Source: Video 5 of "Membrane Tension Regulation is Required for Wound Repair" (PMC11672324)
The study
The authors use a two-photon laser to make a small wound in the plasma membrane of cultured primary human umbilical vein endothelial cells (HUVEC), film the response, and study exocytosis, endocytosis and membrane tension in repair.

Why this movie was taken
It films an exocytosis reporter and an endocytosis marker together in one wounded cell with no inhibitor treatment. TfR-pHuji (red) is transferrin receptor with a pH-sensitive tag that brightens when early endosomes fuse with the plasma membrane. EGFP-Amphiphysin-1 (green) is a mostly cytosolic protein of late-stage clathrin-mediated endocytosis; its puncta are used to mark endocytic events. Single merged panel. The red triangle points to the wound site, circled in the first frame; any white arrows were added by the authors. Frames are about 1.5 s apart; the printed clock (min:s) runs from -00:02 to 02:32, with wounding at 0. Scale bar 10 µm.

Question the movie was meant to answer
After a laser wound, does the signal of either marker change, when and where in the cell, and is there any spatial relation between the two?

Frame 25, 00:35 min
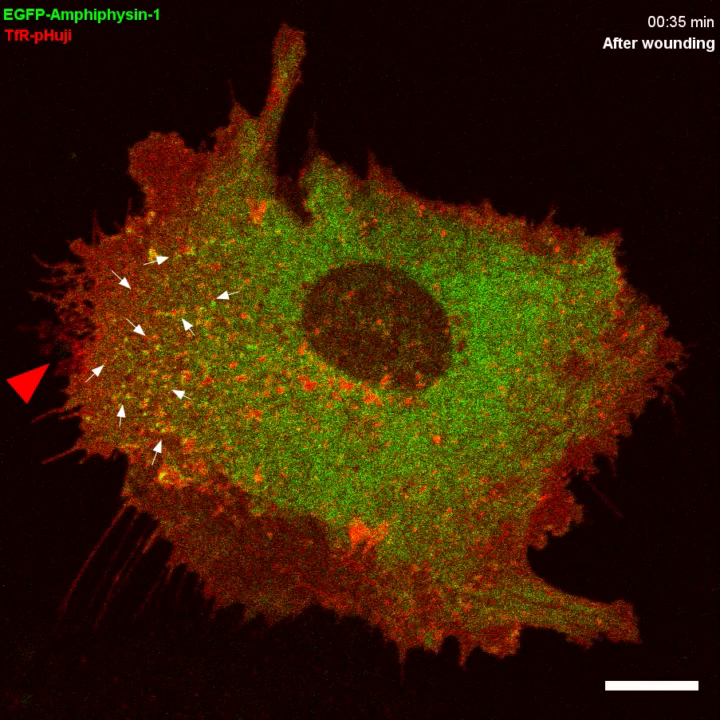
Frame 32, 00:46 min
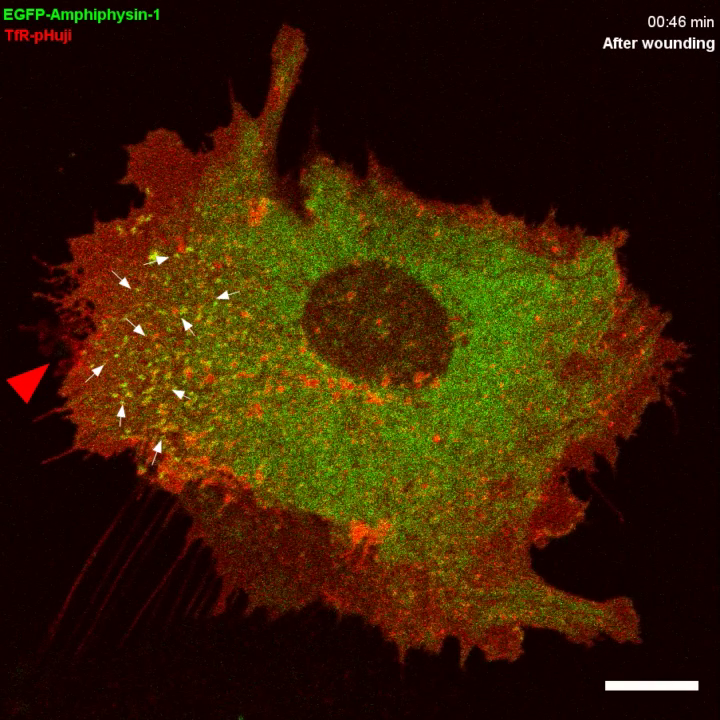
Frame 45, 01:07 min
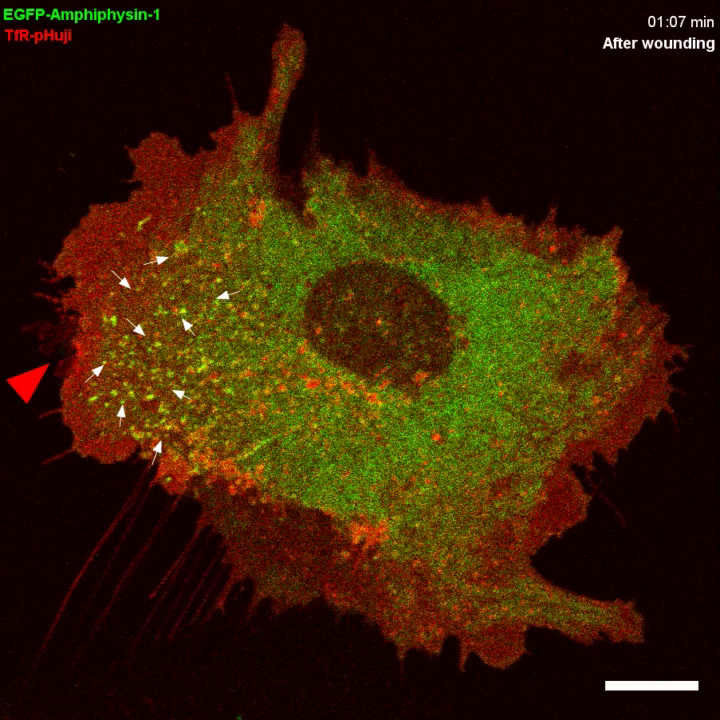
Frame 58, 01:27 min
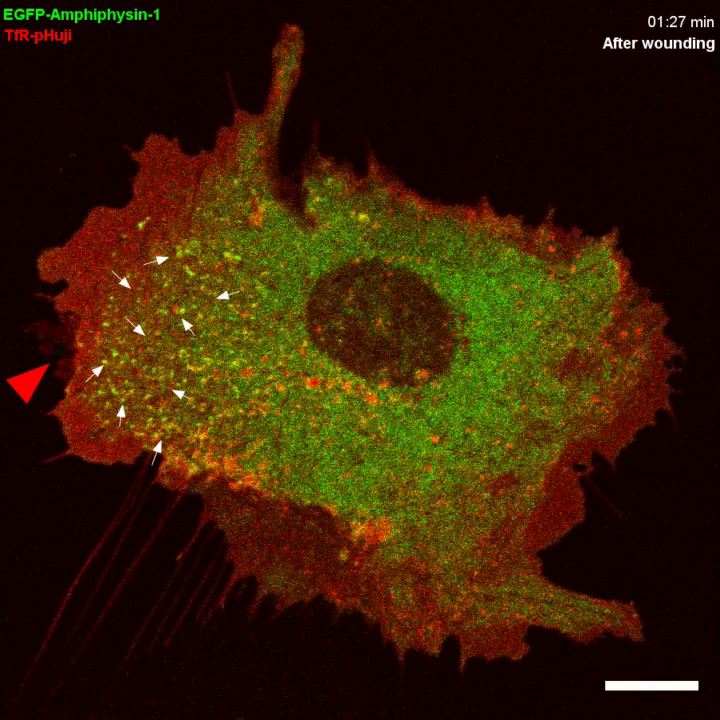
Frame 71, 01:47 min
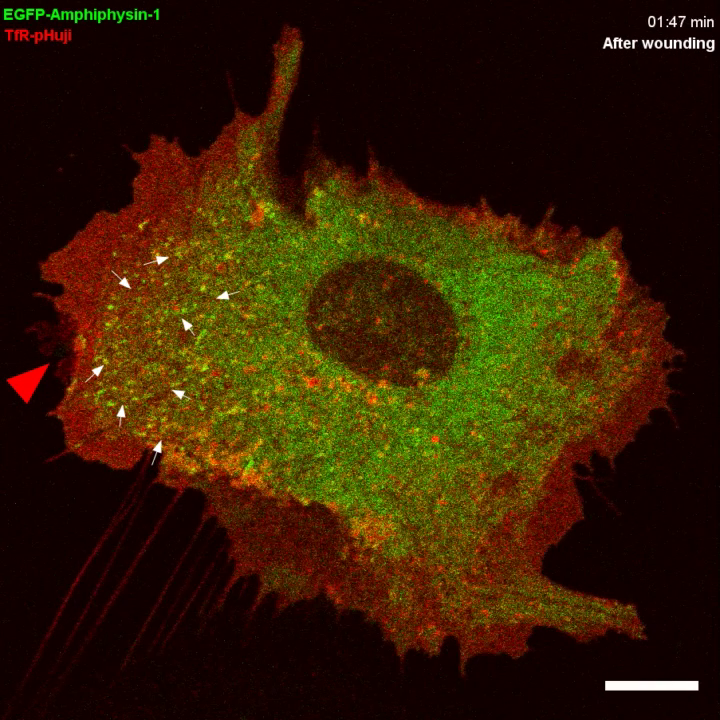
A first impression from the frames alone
Long amphiphysin tubules are straight, share a local direction and lengthen at near motor-like speed. Frames: rods form from about 0:53. The longest goes from about 4-5 µm at 1:07 to about 7 µm at 1:13, roughly 0.3-0.5 µm/s, then breaks with a gap at 1:16. Most rods in the lower half run obliquely, roughly parallel to the retraction fibres and toward the nuclear region. Those near the upper border run more horizontally or slope the other way (1:21, 1:30, 2:32). Known: BAR-domain proteins can coat and stabilise tubules, and overexpression can itself tubulate membrane. Inference: slack membrane may be pulled inward along microtubules or the contractile axis, not only invaginating passively. This would be a bulk retrieval route distinct from single coated pits.

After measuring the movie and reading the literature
Wound-side amphiphysin rods grow mostly toward the nucleus
In one laser-wounded endothelial cell, some spots of the protein amphiphysin stretched into thin rods, and in 7 of 10 growth episodes measured the nucleus-facing end moved inward while the outer end stayed almost still; what drives this was not tested.

The tests that would identify the cause could not be run: there is no microtubule or motor label, no inhibitor movie of this kind, no endogenous amphiphysin and no unwounded amphiphysin movie. Growth did not repeat in any of the 5 other movies, though only 2 carry amphiphysin and neither gave a fair test.

What is seen, in one cell, is this. After the wound closes, amphiphysin gathers in spots, and some become rods. A line filter gives no detections in the first 20 frames of a wound-side area and none in a far-side area at any time, but 22, 31, 23 and 20 per ten frames between frames 31 and 70. Both areas were drawn by hand, many detections are short or stationary, and a whole-cell count at eight sampled frames shows no clear rise. The longest rod starts at frames 40-41 beside bright transferrin receptor. Its front moves at about 0.5 µm/s and it spans about 8 µm by frames 49-50, with a gap already present at frames 48-50.

Of 10 growth phases chosen by eye, 7 had a nearly still outer end and a nucleus-side end advancing at 0.12-0.48 µm/s. Two moved at both ends and one grew outward. Several shrank again.

The direction claim holds in part. The 25 lower rods share an axis of about 19° (p about 0.002). The 6 upper rods tilt the other way but are too few (p=0.24). Rods lie a median 55° from the estimated retraction-fibre axis, and nucleus-pointing is no better than with shuffled angles (p=0.17).

One-ended inward growth favours pulling (about 50%; dynein about 35%), but amphiphysin overexpression or coating of an existing tube remain open. Red signal on the rod does not show an open tube, since the two colours are correlated even in noise (r=0.64). The gap cannot be called a cut. A bulk retrieval route is untested.

In the source paper, Figures 1 and 2 and the text and supplement passages I read speak only of puncta. I did not view the supplementary figures as images, Figures 3-7 or Video 7.

The nearest paper I opened, PMC5576516, reports dynein-pulled BAR tubes without a wound. PMC7725609 reports endophilin tubules in repair. What is left as new is the measured growth of amphiphysin rods in one repairing endothelial cell. The next test is a microtubule label with dynein inhibition, beside an unwounded cell.

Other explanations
1) Overexpressed amphiphysin coat drives the tube, no motor: about 25%. For: EGFP-amphiphysin is expressed from a construct, rods lie where its puncta are bright, N-BAR tubulation is established. Against: does not by itself predict mostly nucleus-ward, one-ended growth. No unwounded control to test it. 
2) Amphiphysin spreading over a tube that already exists, at the surface or endosomal: about 18%. For: the moving front is amphiphysin; no clean membrane channel. Against: no red line in the later gap segment at frames 34-43 (-4±4), but an acidic tube would be dark in TfR-pHuji. 
3) Actin flow or contraction dragging membrane: about 5%. Against: 7 of 10 bases nearly still; whole-movie drift only 7-8 px. 
4) Artefact (noise, drift, author arrows, codec): about 2% for the long rods, which are visible frame to frame; some of the short stationary detections could be merged puncta or residual arrow edges.

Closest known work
Nearest opened: PMC5576516 (passages). Same: BAR-protein-coated endocytic tube extended from one end, attributed there to dynein. Differs: endophilin and toxin cargo, ATP-depleted cells, no wound, slower. 
PMC7725609 (opened, first passages only). Same: BAR-marked tubular endocytosis in plasma membrane repair. Differs: endophilin-A2, clathrin-independent, pore-forming toxin, caveolin-1-null fibroblasts; no growth speeds in the passages read. 
Abstract or opening only: PMC4614383 (amphiphysin/BIN1 stabilises tubes), PMC5537229 (PIP2-dependent surface tubules), PMC5558267 (clathrin-mediated retrieval after endothelial exocytosis). 
Source paper PMC11672324 opened in passages. 
Left as new: measured one-ended growth of amphiphysin-1 rods in the late repair phase of 1 endothelial cell.

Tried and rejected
Blob-eccentricity detector missed the visible long rod and was dropped. Retraction-fibre alignment: not supported. Aim at the nucleus: not better than shuffled angles. Red continuity as a scission test: undecided because of cross-talk or compression and weak signal. Directed growth in Video 1: stationary in the lines tested, and the one clear rod was missed. Whole-cell counts at sampled frames in the main movie showed no clear rise. Detector counts in other movies are not normalised for brightness, area or marker. Kymographs 9-11 of a check caught no clear rod.

